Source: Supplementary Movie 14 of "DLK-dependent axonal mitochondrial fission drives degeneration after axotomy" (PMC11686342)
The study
The authors cut single axons of human iPSC-derived glutamatergic neurons (i3Neurons, 10-14 days old) with a two-photon laser, film the axon live, and test the roles of the kinase DLK and of mitochondrial proteins in the response.

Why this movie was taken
It belongs to the tests of DLK after axotomy. The list gives this number as neurons pretreated for 1 h with the DLK inhibitor GNE3511 (500 nM). This is unsure: the two colours fit better with the movies of DLK-GFP (green) and mitochondrial RFP (red), either in neurons with normal DLK or in DLK-knockout neurons given back a DLK-GFP construct. No label names the treatment or colours. Single panel, one axon, 65 frames. The clock runs from 00:00 to 05:20 (min:s), about 5 s per frame; by the methods, five images precede the cut. The position of the cut and the direction of the cell body are not labelled. Scale bar 25 µm.

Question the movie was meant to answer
What do the mitochondria of the axon, and the green signal, do in the minutes after the cut under this condition?

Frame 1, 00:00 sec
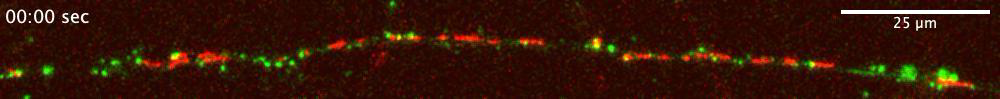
The subject is about 165 µm of a single human i3Neuron axon, a thin process far longer than its cell body could supply by diffusion. In axons generally, kinesins and dynein move mitochondria and vesicles along microtubules, and parked mitochondria supply ATP and buffer calcium locally. The two signals are very probably mitochondrial RFP and DLK-GFP. The file numbered next in this study, listed as DLK-knockout neurons given back DLK-GFP, shows mitochondria in one channel only, so the two files have probably been exchanged and this axon probably carries rescued DLK-GFP without GNE3511; that remains an inference. DLK is a kinase upstream of JNK; in other neurons it is palmitoylated, rides on vesicles and helps turn axon damage into a stress or regeneration response. The laser cut will open the membrane and let calcium in, testing whether mitochondria fragment or stop, and whether DLK moves or gathers on them.

By the methods, the axon is still uncut at this point, and it runs continuously across the field. Its mitochondria are mostly rods of about 2–6 µm spaced along the shaft, with no general fragmentation or swelling. The presumed DLK-GFP is punctate, as expected for vesicle-bound protein. Its spots lie both between mitochondria and over them, overlapping little more often than chance along so crowded a shaft. Larger clusters at one end could be varicosities or aggregates of overexpressed protein. One frame cannot show which organelles are moving.

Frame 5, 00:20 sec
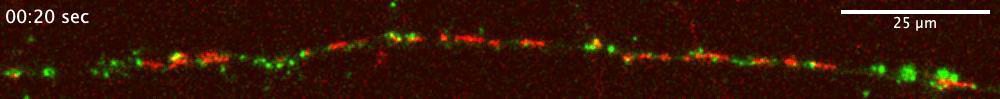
The uncut axon holds its mitochondria parked while it transports at least one presumed DLK-GFP carrier. The clock has now covered the five images that, by the methods, precede the cut, and the axon shows no break, swelling or retraction.

Its mitochondria hold their places and rod shapes for 20 s, with no lasting fission or fusion. A motor-driven organelle moving at a typical 0.5–1 µm/s would have gone 10–20 µm, so these are probably docked, as most axonal mitochondria are in other neurons.

One faint DLK-like punctum does travel: it leaves the stretch beside the large clusters at 00:00 and covers about 17 µm by 00:20, roughly 0.9 µm/s, passing several mitochondria without stopping for long. That speed and steady direction fit a vesicle pulled by motors, as expected of palmitoylated DLK, although without a known cell-body direction the motor cannot be named. The other bright puncta only jitter, and the large clusters neither grow nor disperse. One punctum stays against the same mitochondrion throughout, which suggests a stable contact or shared confinement in a narrow axon, but does not prove binding. So before injury mitochondria rest and vesicle transport runs; sustained rounding or arrest after the cut would stand out against this.

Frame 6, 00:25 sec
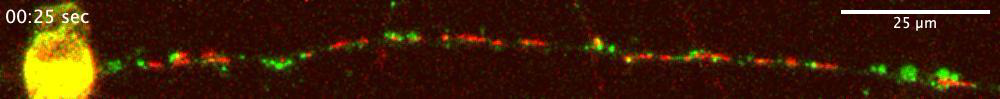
The laser has now cut the axon at the end opposite the large DLK-like clusters, and the nearest mitochondrion responds at once. A patch about 12 µm wide saturates both channels where separate mitochondria and puncta lay 5 s earlier. This is probably laser-induced light emission and damaged, autofluorescent material, perhaps with a cavitation bubble, so its overlapping signals are not evidence of DLK joining mitochondria, and the severed tip is hidden.

The first mitochondrion beyond the patch, about 10 µm away, has shortened from roughly 3.4 to 2.1 µm within one frame: its cut-facing end has drawn in and its far end has stayed put, so it contracted and was not simply dragged. A string of DLK-like puncta about 30 µm away also bunches together, which probably reflects slight recoil of the released axon. Mitochondria farther out are still rods in nearly their former places.

A cut opens the membrane and calcium enters. It is not reported here, but a companion calcium movie of this study, in another axon given only solvent, shows calcium already raised more than 120 µm away in the first frame after the cut. If this axon behaves alike, calcium may already be high along its whole length while most mitochondria have not yet changed. The travelling DLK-like punctum keeps going toward the cut.

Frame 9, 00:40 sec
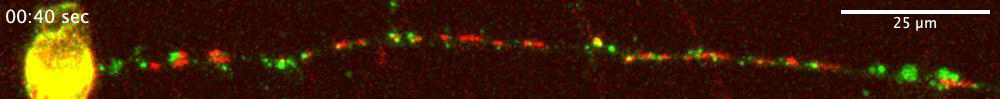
The mitochondria nearest the wound are contracting, and the response is spreading outward. The one about 10 µm from the damaged patch is now about 1.6 µm long, half its resting length. About 20 µm away, two mitochondria lying side by side become more compact: the pair shortens from roughly 5 to 3 µm, mainly because its cut-facing end draws in while the far end stays put. Raised calcium could cause this by making mitochondria contract and round up, but the pair could partly have slid into closer overlap. A rod about 40 µm away is just starting to draw in the same end, and one about 75 µm away begins to thin near its middle. This thinning is an early sign of division, though no gap is complete. Mitochondria farther along are still rods.

The travelling DLK-like punctum, about 95 µm from the wound, has hardly moved since 00:30. The pause follows the cut closely, but one vesicle that stops beside parked mitochondria may only have stalled. Other puncta shift slightly, and the large clusters are unchanged. Fifteen seconds is probably too short to judge kinase recruitment.

The saturated patch persists, so light emitted during the laser pulse cannot explain it; lasting autofluorescent damage is more likely.

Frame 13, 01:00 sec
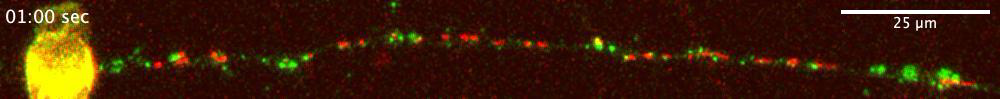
The mitochondria now pinch apart or contract in place, well beyond the wound. The clearest apparent division is about 75 µm from the damaged patch: a 4 µm rod narrows at its middle, and by 00:50–01:00 it is two compact bodies about 2.5 µm apart. The DLK-like punctum that lay on this rod before the cut stays on its cut-facing half, to one side of the gap. By contrast, a rod about 40 µm away draws in from nearly 3 to 1.3 µm and stays single; its small neighbour was already separate before the cut. Mitochondria about 90 µm away that were already partly divided also come apart. The pieces barely drift, so this is a shape change and not transport. Mitochondria farthest from the cut remain mostly elongated.

The changes do not run in strict order of distance, so each mitochondrion's own sensitivity probably matters. Calcium could be driving Drp1-dependent fission or constriction; in injured corticospinal and cultured axons, fragmentation needs Drp1 and mitochondrial calcium uptake (PMC8209475). If the RFP fills the matrix, a gap could also be a constriction with the outer membrane still continuous.

The travelling DLK-like punctum resumes by 00:45 and reaches a mitochondrion with its own DLK-like signal, about 85 µm from the wound, where it can no longer be told apart. Other puncta hold their places, with no clear new gathering on the shortened mitochondria.

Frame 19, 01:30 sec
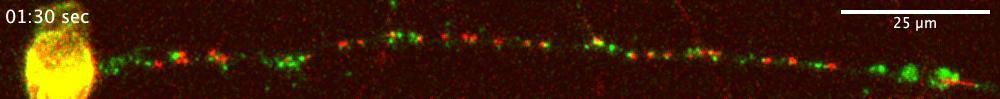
The mitochondrial shape change now reaches farther along the axon. About 110–125 µm from the wound, rods that were still elongated at 01:00 draw in to compact spots: one by about 01:10–01:20, a more distant one from 4 to 1.7 µm between 01:00 and 01:25. In both, the cut-facing end moves and the far end stays, and no second piece appears, which favours contraction over completed fission. A longer mitochondrion at roughly 105 µm also shortens slowly, here by drawing in its far end. The mitochondrion beside the large DLK-like clusters stays long and thin.

The leading changes spread outward at roughly 2–3 µm/s. Calcium in the companion movie crosses such a distance within 5 s, so the delay probably lies in local steps after calcium arrives, although a slower signal remains possible.

Most presumed DLK-GFP puncta stay put. The one at the cut-facing end of the mitochondrion about 125 µm away shifts 1–2 µm as that end retracts, ending beside the compact body, which suggests a loose link. Another leaves the mitochondrion where the earlier traveller arrived, and may be that same traveller. It runs toward the cut from 01:15 to 01:25 at roughly 0.6 µm/s, then stops on the nearer daughter of the rod that split, about 76 µm from the wound. If it is one vesicle, motor transport still works there; this single encounter does not show recruitment.

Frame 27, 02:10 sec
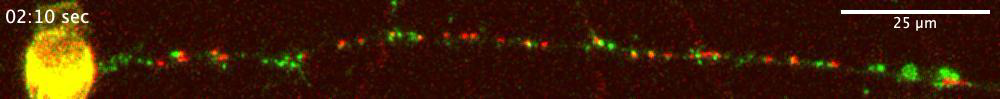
Most mitochondria along the shaft have finished changing: the fragmented and rounded ones stay short in nearly the same places, with no sustained re-elongation or fusion. If calcium triggered the change, these organelles have not reversed it within about 105 s of the cut.

The response is still working at its far reach. The long mitochondrion beside the large DLK-like clusters, about 145 µm from the wound, shortens from roughly 6 to 4 µm as its end away from the cut draws in. A small DLK-like punctum at that tip moves back with it, so this is true retraction and not loss of focus, and the two are probably linked. The mitochondrion at about 105 µm also continues to shorten slowly.

The mobile DLK-like punctum rests on the first daughter mitochondrion until about 01:35, creeps some 3 µm toward the cut, and by about 02:05 overlaps the second daughter of the same divided rod. Its first contact was therefore temporary; the second could be docking or chance confinement. The clusters persist, without general gathering on mitochondria.

About 35 µm from the wound, the axon shows a thin side process roughly 3–4 µm long, filled with DLK-like signal beside a group of puncta; it is continuous from about 01:30. It may be new outgrowth, or an existing filopodium or branch that DLK-GFP enters, since faint spots lay there before.

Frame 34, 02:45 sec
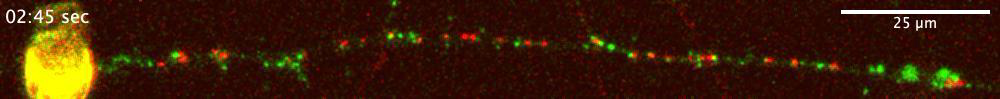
Along most of the shaft, small fragments and rounded mitochondria keep their spacing, with no clear re-elongation, fusion or further division, so the change persists more than two minutes after the cut. The slowest responders are still contracting: the mitochondrion about 105 µm from the wound falls to roughly 2.7 µm, half its resting length. The far one beside the large DLK-like clusters falls to about 3 µm, its tip still retreating together with the same DLK-like punctum. Late contraction in these two, when others finished within a minute, suggests that size, local calcium handling or tethering sets the pace.

The clearest event among the puncta is a separation. The presumed DLK-GFP punctum that had stopped on the second daughter mitochondrion, about 73 µm from the wound, overlaps it until about 02:25, then slides off toward the cut and lies roughly 2 µm away by 02:40, while the mitochondrion stays put. It has thus visited both daughters of the divided rod and left each, which argues against stable capture here. At about 0.15 µm/s its pace is well below its earlier run, probably reflecting intermittent motor pulling or a tether giving way.

The large DLK-like clusters persist, and so does the thin DLK-filled side process about 35 µm from the wound.

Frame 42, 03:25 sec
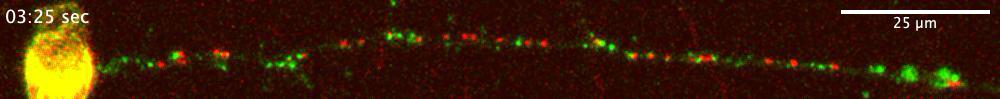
The mitochondrial response is nearly complete, with no recovery three minutes after the cut. The far mitochondrion beside the large DLK-like clusters has now contracted to about 2–2.5 µm, less than half its length at 01:30, and the punctum at its tip has come back with it. So the response finally reached about 145 µm, more than a minute later than at 125 µm.

The two daughters of the rod about 75 µm from the wound remain roughly 2.5 µm apart, and other short mitochondria also keep their spacing. Detached daughters could be tethered to the cytoskeleton or confined by the narrow axon. The closest pairs, however, might still share an outer membrane, so stable spacing does not establish fission. Without visible re-elongation or fusion, this is not a response that reverses within minutes, although the calcium presumed to trigger it may already be falling, as it does slowly in the companion calcium movie.

The presumed DLK-GFP punctum that left its mitochondrion now stays parked about 2 µm away, probably docked or stalled, and does not return. Other puncta and the large clusters mostly jitter, so a general move onto mitochondria is still not seen. The shaft shows no clear retraction or new swelling, and the side process about 35 µm from the wound is still there.

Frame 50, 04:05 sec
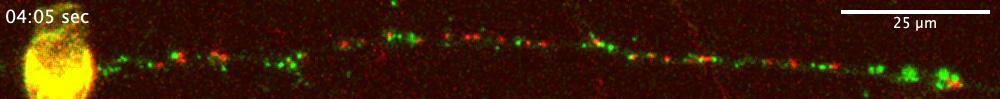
The axon still transports mitochondria far from the wound more than three minutes after the cut. A small, compact mitochondrion enters the far end of the imaged stretch by 03:35–03:40, about 150 µm from the damaged patch, and travels toward the cut at a fairly steady 0.3 µm/s. By 04:00 it has reached the now contracted mitochondrion beside the large DLK-like clusters, and by 04:05 the two cannot be told apart. They may simply overlap; fusion would need more evidence.

This pace fits motor-driven movement along microtubules, so tracks, motors and ATP probably still work there. In other neurons, high calcium halts mitochondria through Miro (PMC4211407). The resident here contracted earlier, so if calcium caused that, it has probably fallen below the level that stops transport; calcium is not reported. Without a known cell-body direction, the motor cannot be assigned.

The traveller carries no clear DLK-like signal. Nearer the wound, fragmented mitochondria keep their spacing, and the previously mobile punctum remains parked, with no general recruitment.

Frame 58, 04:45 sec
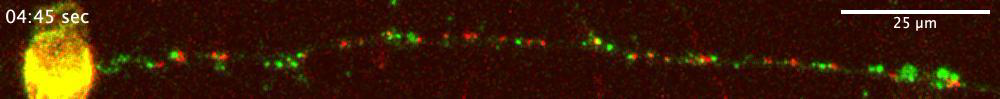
The axon keeps moving a mitochondrion past stationary cargo more than four minutes after the cut. By 04:15, a compact mitochondrion emerges on the cut-facing side of the contracted mitochondrion beside the large DLK-like clusters. It is probably the earlier traveller, so their overlap was most likely a passing encounter and not lasting fusion, although brief membrane contact or a piece released by the resident cannot be excluded.

It crosses the neighbouring DLK-like cluster from about 04:25, nearly pauses between 04:30 and 04:40, and is clear of it by 04:45, about 135 µm from the damaged patch. Bursts near 0.4 µm/s around this pause suggest motor-driven transport slowed by crowding or temporary tethering. The cluster stays behind and the mitochondrion carries off no obvious DLK-like signal, arguing against stable capture.

Nearer the wound, the short mitochondria neither re-elongate nor divide further, and the previously mobile punctum remains parked. Transport far from the cut thus coexists with persistent mitochondrial fragmentation or rounding.

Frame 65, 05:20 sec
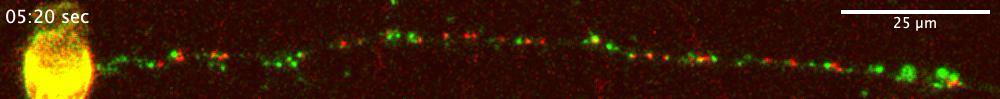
The axon carries its moving mitochondrion into the stretch where residents contracted earlier, then parks it. From 04:45 the traveller covers about 4.5 µm in 5 s (0.9 µm/s, its fastest step), passes a small group of presumed DLK-GFP puncta, slows after 04:55, and by 05:10 rests against a short mitochondrion about 125 µm from the damaged patch, staying there to 05:20. Motors and tracks therefore still work where the injury response had already reached. The stop is probably local docking, tethering or crowding; calcium-dependent arrest through Miro cannot be excluded, and the two mitochondria look adjacent, not fused.

Elsewhere the short mitochondria keep their shapes and spacing, and puncta and large clusters only jitter. By the end, nearly five minutes after the cut, the axon thus shows lasting fragmentation or rounding without general gathering of the DLK-like signal on mitochondria. With treatment unconfirmed and no control here, this cannot show whether the response needs DLK.

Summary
A human neuron's axon relies on mitochondria parked along its shaft for local ATP and calcium buffering, and on motors to deliver cargo. Before the cut (00:00–00:20), this axon held still, rod-shaped mitochondria and mostly stationary presumed DLK-GFP puncta, while one punctum ran toward the future cut at about 0.9 µm/s. The cut was first visible at 00:25, and in that frame the nearest mitochondrion, about 10 µm away, had already shortened. A pair 20 µm away compacted by 00:40, a rod 40 µm away contracted by 00:55, and a rod about 75 µm away separated into two bodies by 00:50–01:00. Mitochondria 110–125 µm away rounded by 01:25, nearly all in place. Two slow responders, at about 105 and 145 µm, went on shortening until after 03:00. The short forms persisted to the end. Injury calcium is the probable trigger, but it was not measured here. Transport continued: the punctum's run went on after the cut, a DLK-like punctum ran and crept until 02:40, and from 03:35 a mitochondrion travelled from about 150 to 125 µm from the wound, parking by 05:10. The shaft beyond the wound neither retracted nor swelled clearly, but a thin, DLK-filled side process appeared about 35 µm away from about 01:30.

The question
The movie answers this partly. After the cut, rod-shaped mitochondria shorten, round up or split, mostly within a minute, broadly outward from the wound, and stay that way to the end (compare 00:00 and 00:40 with 02:10, 03:25 and 05:20). The presumed DLK-GFP puncta and large clusters mostly stay in place, with no general move onto mitochondria. Puncta that already touched a mitochondrion often stay with it as it contracts, and overlap with the shortened mitochondria becomes higher than chance in the middle of the axon. One mobile punctum made only temporary contacts, with both daughters of a divided rod (01:25–02:40). The damaged patch hides the severed tip. The next-numbered movie lacks the DLK-GFP channel its listing calls for, so this one is probably the DLK-GFP rescue of DLK-knockout neurons and not the GNE3511 test; that is not confirmed. Mitochondria also shorten in the companion solvent-treated axon and in that single-channel axon, but single axons cannot show how much DLK contributes.

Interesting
1. The leading mitochondrial changes spread at roughly 2–3 µm/s, from 10 µm at once to 110–125 µm after about 45 s. A companion calcium movie (another, solvent-treated axon) shows calcium raised beyond 120 µm within one 5 s frame. The delay therefore probably lies downstream of calcium arrival. Confidence is moderate, because the order was imperfect and the axons differ. Imaging calcium and mitochondria together, faster, would test it.

2. Some rods became two bodies, whereas most contracted to one, usually by drawing in one end while the other stayed fixed. Fission and rounding may coexist, and the fixed end may be a tether. Confidence is good for the shapes and low for mechanism, since a matrix label can show gaps without division. An outer-membrane marker, matrix photoactivation and Drp1 loss would separate them.

3. DLK-like puncta at the ends of two mitochondria moved as those ends retracted (01:00–01:25 and 01:40–03:25). This fits a physical link between DLK vesicles and mitochondria, but confinement in a narrow axon could mimic it. A tethering test or DLK that cannot be palmitoylated, in many axons of known polarity, would tell. A late mitochondrion also moved and parked beside a shortened resident; docking or calcium arrest there is a guess from one event.

